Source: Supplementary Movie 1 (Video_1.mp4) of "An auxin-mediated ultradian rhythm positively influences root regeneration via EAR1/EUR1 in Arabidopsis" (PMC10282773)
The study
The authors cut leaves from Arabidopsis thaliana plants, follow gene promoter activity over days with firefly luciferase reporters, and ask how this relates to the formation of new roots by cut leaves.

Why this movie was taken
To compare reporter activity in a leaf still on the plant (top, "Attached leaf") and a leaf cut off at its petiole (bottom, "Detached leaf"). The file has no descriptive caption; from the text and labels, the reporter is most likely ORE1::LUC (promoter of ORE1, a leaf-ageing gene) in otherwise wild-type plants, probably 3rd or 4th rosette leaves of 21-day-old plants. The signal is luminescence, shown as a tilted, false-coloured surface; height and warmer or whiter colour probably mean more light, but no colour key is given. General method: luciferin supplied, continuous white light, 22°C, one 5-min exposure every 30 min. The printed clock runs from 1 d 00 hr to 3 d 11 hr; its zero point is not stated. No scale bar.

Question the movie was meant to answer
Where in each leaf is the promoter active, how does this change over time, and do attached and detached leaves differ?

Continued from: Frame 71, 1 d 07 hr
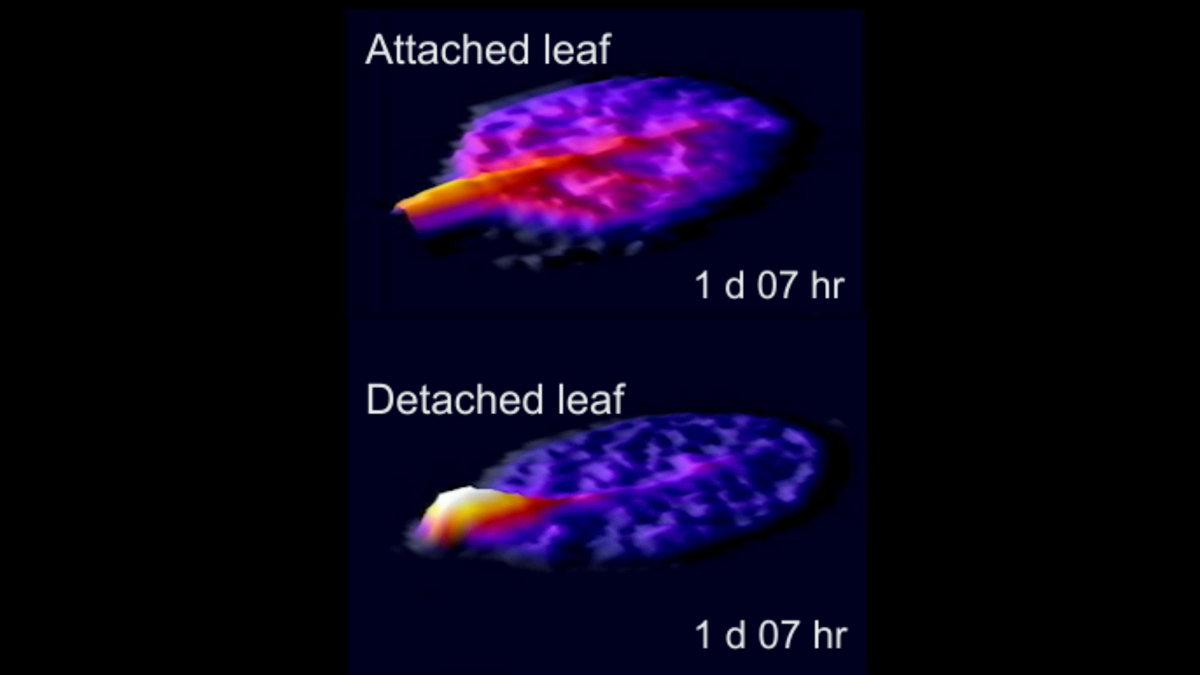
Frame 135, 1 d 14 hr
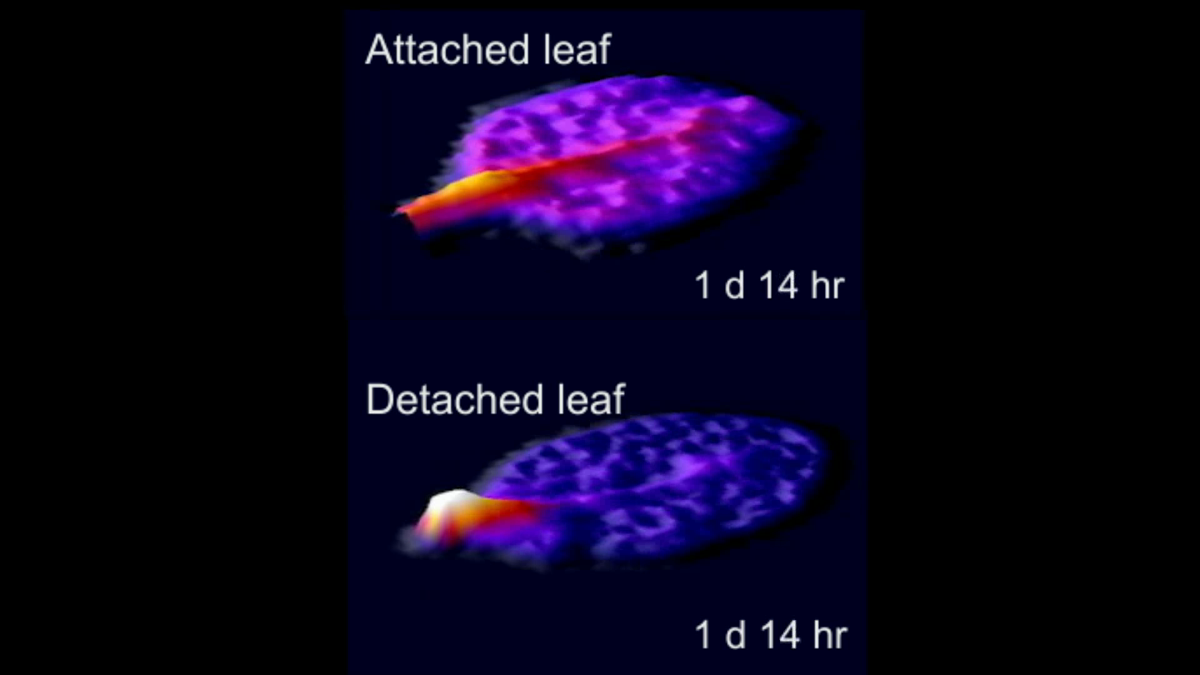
The attached leaf is now redistributing its reporter output rather than holding it level. Over about seven hours the stem-ward end of its petiole dims and its strongest output moves toward where petiole meets blade. The brighter half of the blade gradually loses its advantage, so that difference was temporary. Such slow change allows for real promoter regulation: in other work the circadian clock component PRR9 directly promotes rhythmic ORE1 transcription (PMC8075161), and clocks keep running in continuous light. Clock-driven leaf movement or shifting luciferin supply could also redistribute light this way.

The detached leaf is cycling. While petiole cells near the cut stay at the display ceiling, the shoulder and proximal midrib crest at about 1 d 08 hr and again at 1 d 12 hr, and sink at 1 d 10 hr and 1 d 14 hr. With the crest at 1 d 04 hr, that makes three swings about four hours apart by the printed clock. The blade rises and falls weakly with them, slightly ahead of the shoulder, so the swing reaches the whole leaf. The attached leaf does not share it. A swing this fast is hard to produce by making and losing luciferase alone, so oscillating luciferin, ATP, oxygen, water status or temperature is at least as likely as a pulsing promoter. The faint midrib link at the end belongs to a trough, and mesophyll shows no sustained rise.

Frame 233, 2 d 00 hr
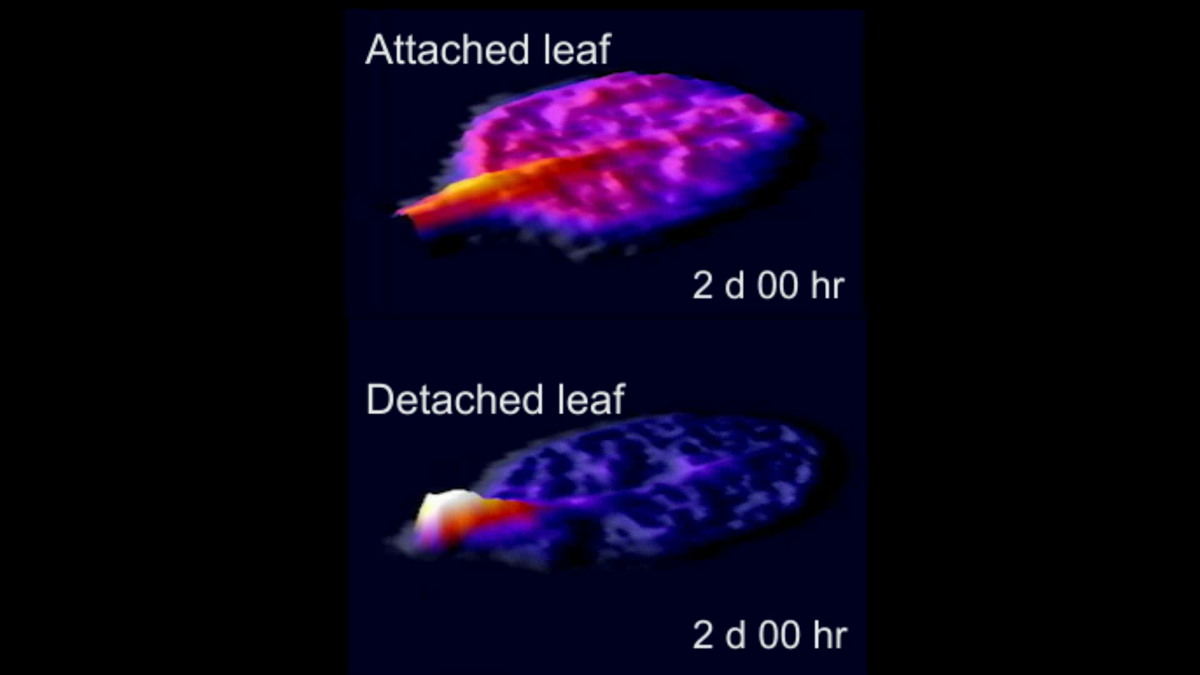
The two leaves are moving their blade output in opposite directions. In the attached leaf, the blade brightens broadly by 1 d 20 hr and stays brighter to 2 d 00 hr, with the largest relative gain at the tip. The stretch where petiole meets blade rises with it and then eases back, while mid-petiole output holds level. The distal midrib now stands out less because the surrounding mesophyll has risen. This rise could be clock-driven promoter activity or early ageing, and only a later fall or further climb would separate them.

In the detached leaf, the blade dims gradually, by about a fifth, and the shoulder keeps cycling about every four hours, cresting near 1 d 16 hr and 1 d 20 hr and rising again by 2 d 00 hr. Each crest is lower than the last, so the blade-side petiole and proximal midrib are losing output beneath the cycle. The cut-facing flank instead keeps gaining. Signals or substrate trapped at the cut may sustain promoter activity there while neighbouring vein and mesophyll lower it, though luciferin depletion away from the cut is possible. Cutting is thus not visibly triggering whole-blade ageing. Many blade patches hold position for hours, so they are lasting features of this leaf.

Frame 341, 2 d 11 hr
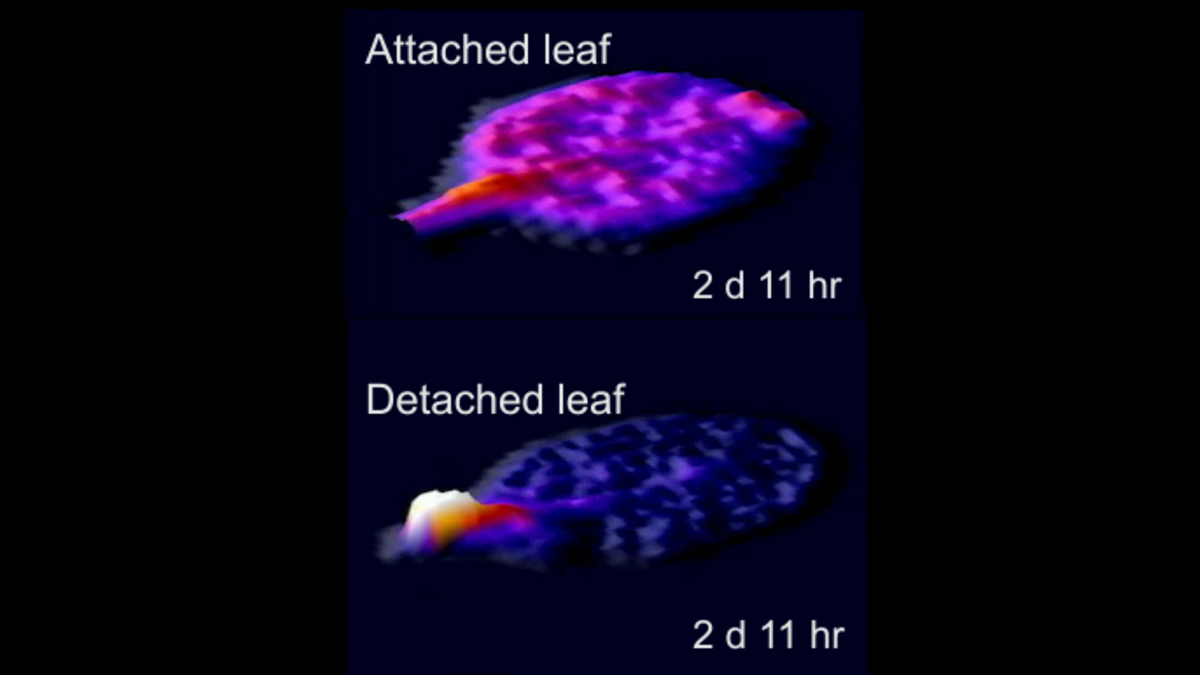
The attached leaf is lowering its reporter output from the high level reached at 2 d 00 hr. Petiole, midrib and most of the blade are dimmer by 2 d 07 hr; the blade then partly recovers by 2 d 11 hr, while the petiole keeps declining. This reversal argues against the blade rise being steady ageing. A clock could drive it, but one rise and fall does not establish a rhythm, and luciferin supply or leaf tilt could contribute. The tip stays bright throughout, perhaps because visible ageing usually runs from leaf tip to base (PMC6843215).

In the detached leaf, strong petiole output extends toward the cut, most quickly between about 2 d 05 hr and 2 d 11 hr, and does not fall back. The dim outer margin of the petiole moves outward as well, so besides more cells near the wound holding the promoter on, a petiole that straightens or lengthens could shift the edge. On the blade side the shoulder only continues its four-hour cycle, cresting near 2 d 01, 2 d 05 and 2 d 10 hr, which explains the brief broadening around 2 d 09 hr. The blade stays dim and the distal midrib weakens, so the response remains local. No root is visible.

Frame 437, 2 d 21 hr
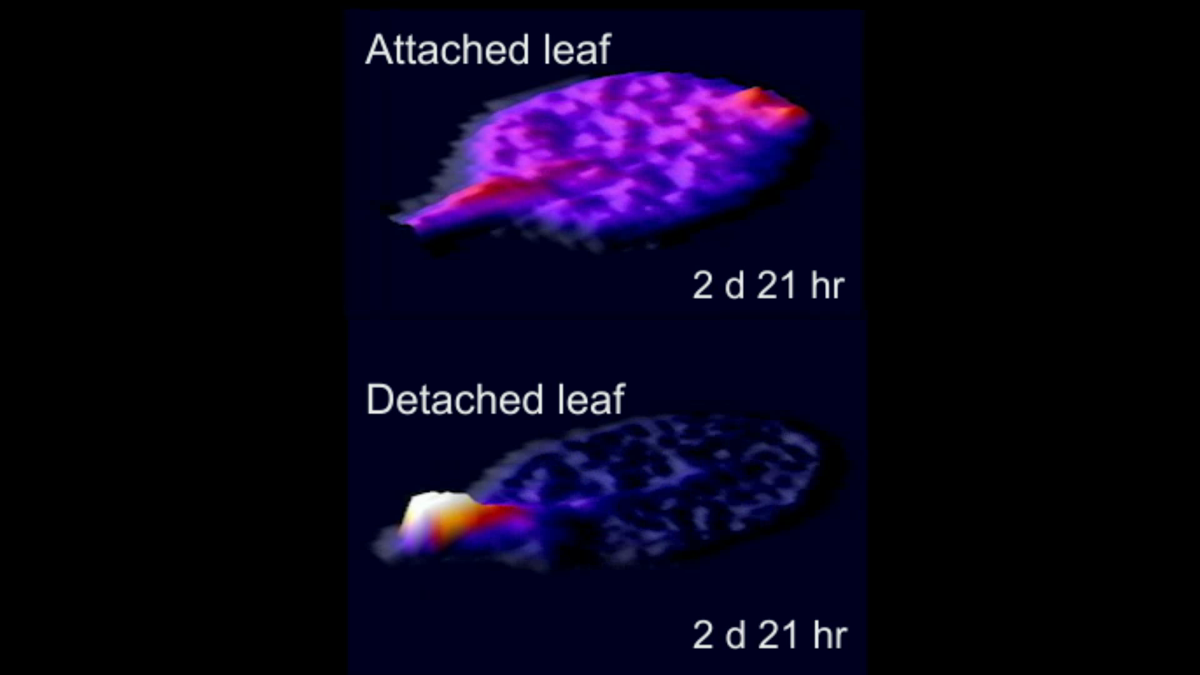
The attached leaf is shifting its strongest reporter output from the petiole to the blade tip. The petiole has dimmed strongly by 2 d 17 hr and then changes little, while the tip brightens and stays bright. The rest of the blade first completes its recovery, reaching a second, lower high near 2 d 14 hr about fourteen clock hours after the first, and then dims steadily from about 2 d 16 hr. The opposite changes in tip and petiole argue against uniform luciferin loss. A tip rise fits tip-first ageing, but one small bright region could also reflect local luciferin supply or curling, and it does not show senescence. Two highs this close do not fit a simple 24-hour rhythm if the printed clock is right, though its scale is doubtful.

In the detached leaf, petiole cells near the cut sustain high output, with a further slight extension toward the cut. The shoulder still crests about every four hours, near 2 d 14, 2 d 18 and 2 d 22 hr, but ever more weakly, and the blade and midrib link fade. Lasting wound or trapped-transport signals probably maintain the cut-zone response, but luciferin retained near the cut could contribute.

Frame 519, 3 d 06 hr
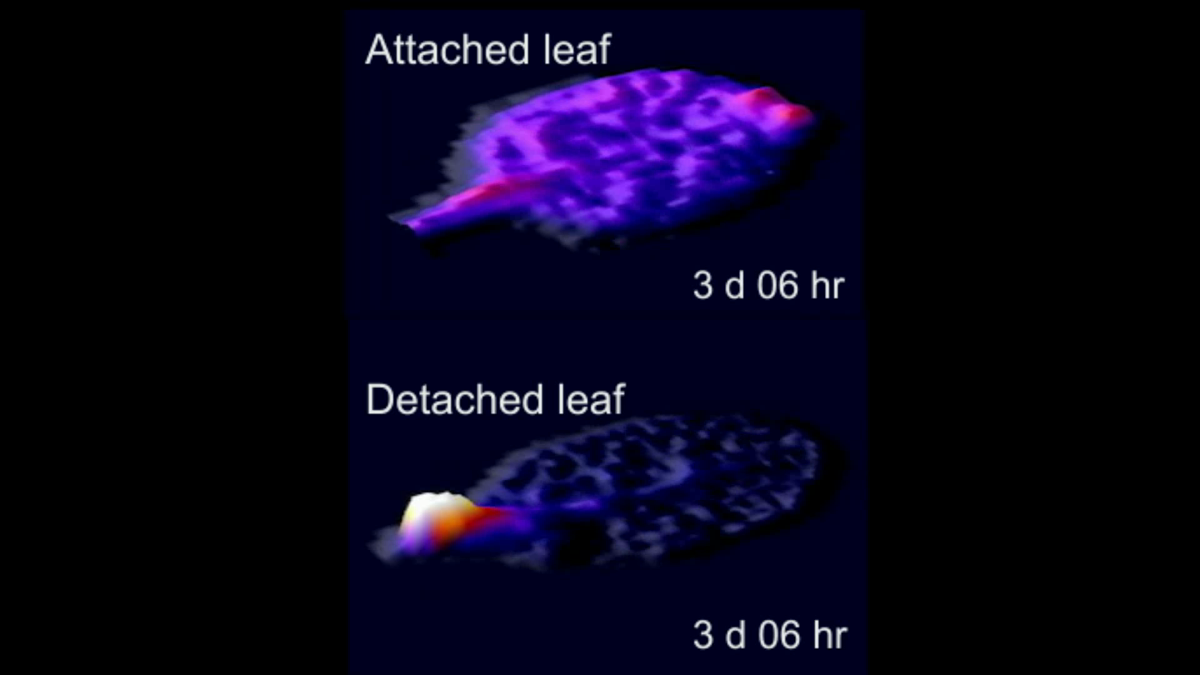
The attached leaf is now lowering its reporter output almost everywhere at once. The blade holds level, with at most a faint third high near 3 d 02 hr, then dims through successive exposures, with the petiole and midrib stretch fading and the tip losing about a fifth. The tip remains the brightest part of the blade, but its decline weakens my suggestion that tip-first ageing was progressing there. Because all regions now fall together, reduced luciferin or energy supply is plausible again. The blade's highs are about twelve to fourteen clock hours apart and each is lower, so a damped rhythm is possible, but it matches a daily one only if the printed clock runs slow against real time.

Petiole cells in the detached leaf hold intense output near the cut, although a saturated display could hide decline at the summit. The blade-side shoulder loses about a third while still cycling every four hours, cresting weakly near 3 d 02 and 3 d 06 hr. The blade stays dim and a thin midrib trace persists. Local wound or trapped-transport signals probably still sustain the promoter at the cut, with no sign of ageing spreading into the mesophyll.

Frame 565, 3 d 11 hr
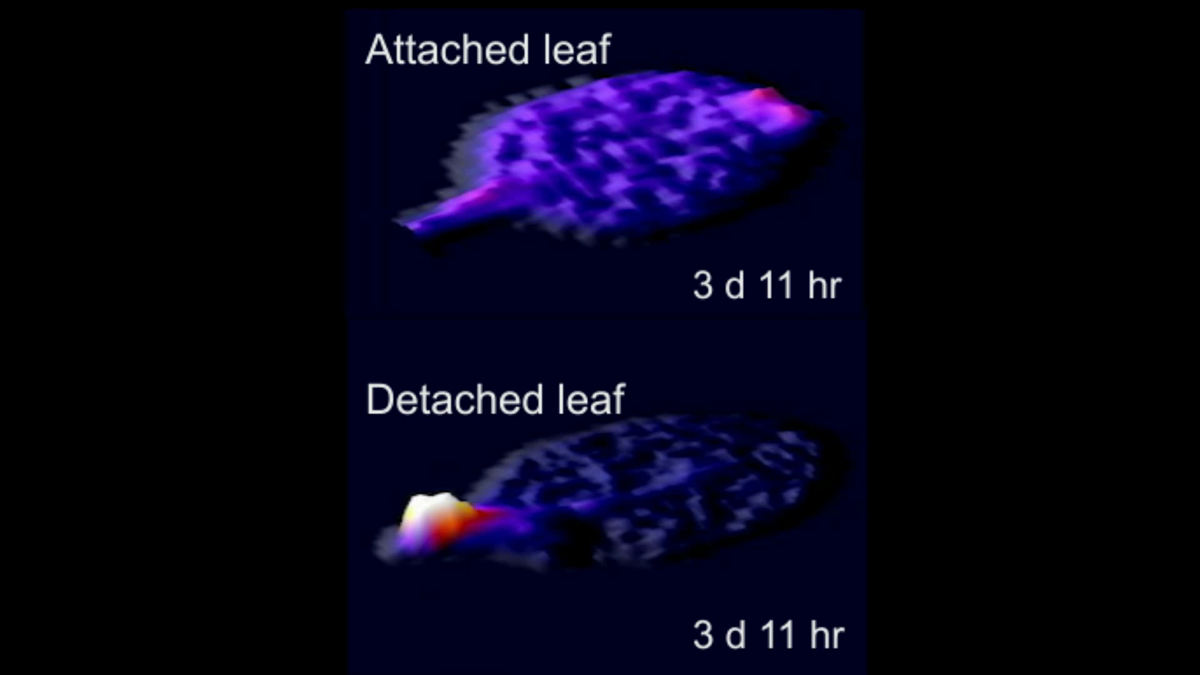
The attached leaf keeps lowering its reporter output, slowly and without a rebound. The bright stretch where petiole meets midrib dims and shortens, and the blade loses about a quarter of its level on the display scale. The tip remains the brightest blade region, though weaker. With earlier highs twelve to fourteen clock hours apart, the next would be due only after the movie ends, so the missing rebound neither supports nor excludes a damped rhythm. Falling promoter activity or dwindling luciferin both remain possible, and steadily advancing ageing is not supported.

Petiole cells in the detached leaf hold their intense output near the cut, with no spread toward the blade, which stays dim with a faint midrib trace. The shoulder sinks near 3 d 08 hr and recovers weakly near 3 d 10 hr, a last small swing of its four-hour cycle. If luciferase activity lasts only hours, as reported in plants with luciferin present, more than two days of high output needs continued synthesis, perhaps driven by wound, ethylene or trapped-transport signals; low luciferin would make the enzyme last longer (PMC5117186). Detachment thus goes with persistent petiole activity rather than whole-blade activation, but these single leaves cannot show whether it helps or restrains rooting.

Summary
A leaf exchanges sugar, auxin, water and cytokinin with the plant through its petiole; cutting wounds that route and blocks it. The reporter, probably ORE1::LUC, follows promoter output rather than ORE1 protein. The detached leaf's opening image matches its closing images in level and patch pattern and vanishes at once, so it is probably a misplaced end frame.

From its true start, the detached leaf has a petiole peak near the cut and a dim blade with a midrib trace. The summit reaches the display ceiling by about 1 d 03 hr, so a later plateau is unproven. The cut-facing flank keeps gaining and its edge moves outward, fastest around 2 d 05–11 hr. The blade-side shoulder and proximal midrib instead swing about every 4.2 clock hours from first to last, with crests that shrink after 1 d 12 hr; the blade follows weakly while dimming.

The attached leaf starts with strong petiole and midrib output and shows no such swing. Its blade has highs near 2 d 00 and 2 d 14 hr, then most of the leaf fades by 3 d 11 hr, leaving the tip brightest.

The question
Partly answered. The two leaves differ clearly in place and trend. In the attached leaf, petiole, midrib and blade are all active; the blade peaks near 2 d 00 hr, and petiole output falls strongly by 3 d 11 hr while the tip stays bright. In the detached leaf, activity concentrates in the petiole near the cut, rising from about 1 d 02 hr and persisting to the end, while the shoulder oscillates and declines and the blade weakens.

One leaf of each kind, an uncertain reporter, no intensity key, saturation and unknown luciferin distribution limit the cause and size of the difference. The panels renew about every 19 and 38 clock minutes, not every 30, so absolute times and periods are uncertain. The movie shows no rooting.

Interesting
1. The detached leaf's shoulder rises and falls in about 14 regular cycles, 4.2 clock hours apart and steady to within about a quarter of an hour; the blade leads by about half an hour and the attached leaf does not follow. The rhythm is certain in this movie, its cause is not. Cycling luciferin, ATP, oxygen, water status or temperature in a cut leaf seems at least as likely as a pulsing promoter, because luciferase would have to be made and lost very fast. Test it with a constitutive luciferase, logged temperature, both leaves in one field and replicate leaves.

2. Petiole cells on the cut side gain output for more than a day, and their bright edge moves outward. This could be delayed recruitment by ethylene, ABA or trapped metabolites. The gain is fairly certain; recruitment is less so, because the dim outer margin moves too, as if the petiole straightened or lengthened. Test it with unsaturated imaging, tissue landmarks, and ethylene- or ABA-signalling mutants.

3. The attached tip gains output while the petiole loses it, and the detached blade dims while its petiole stays active, so regions of a leaf appear to be regulated separately. The tip could mark early tip-first ageing, though curling or local luciferin could do the same. I am moderately sure of the pattern, not of ageing. Test with ORE1 transcript and chlorophyll in dissected tip, blade and petiole, and with wounding or vein blocking without detachment.

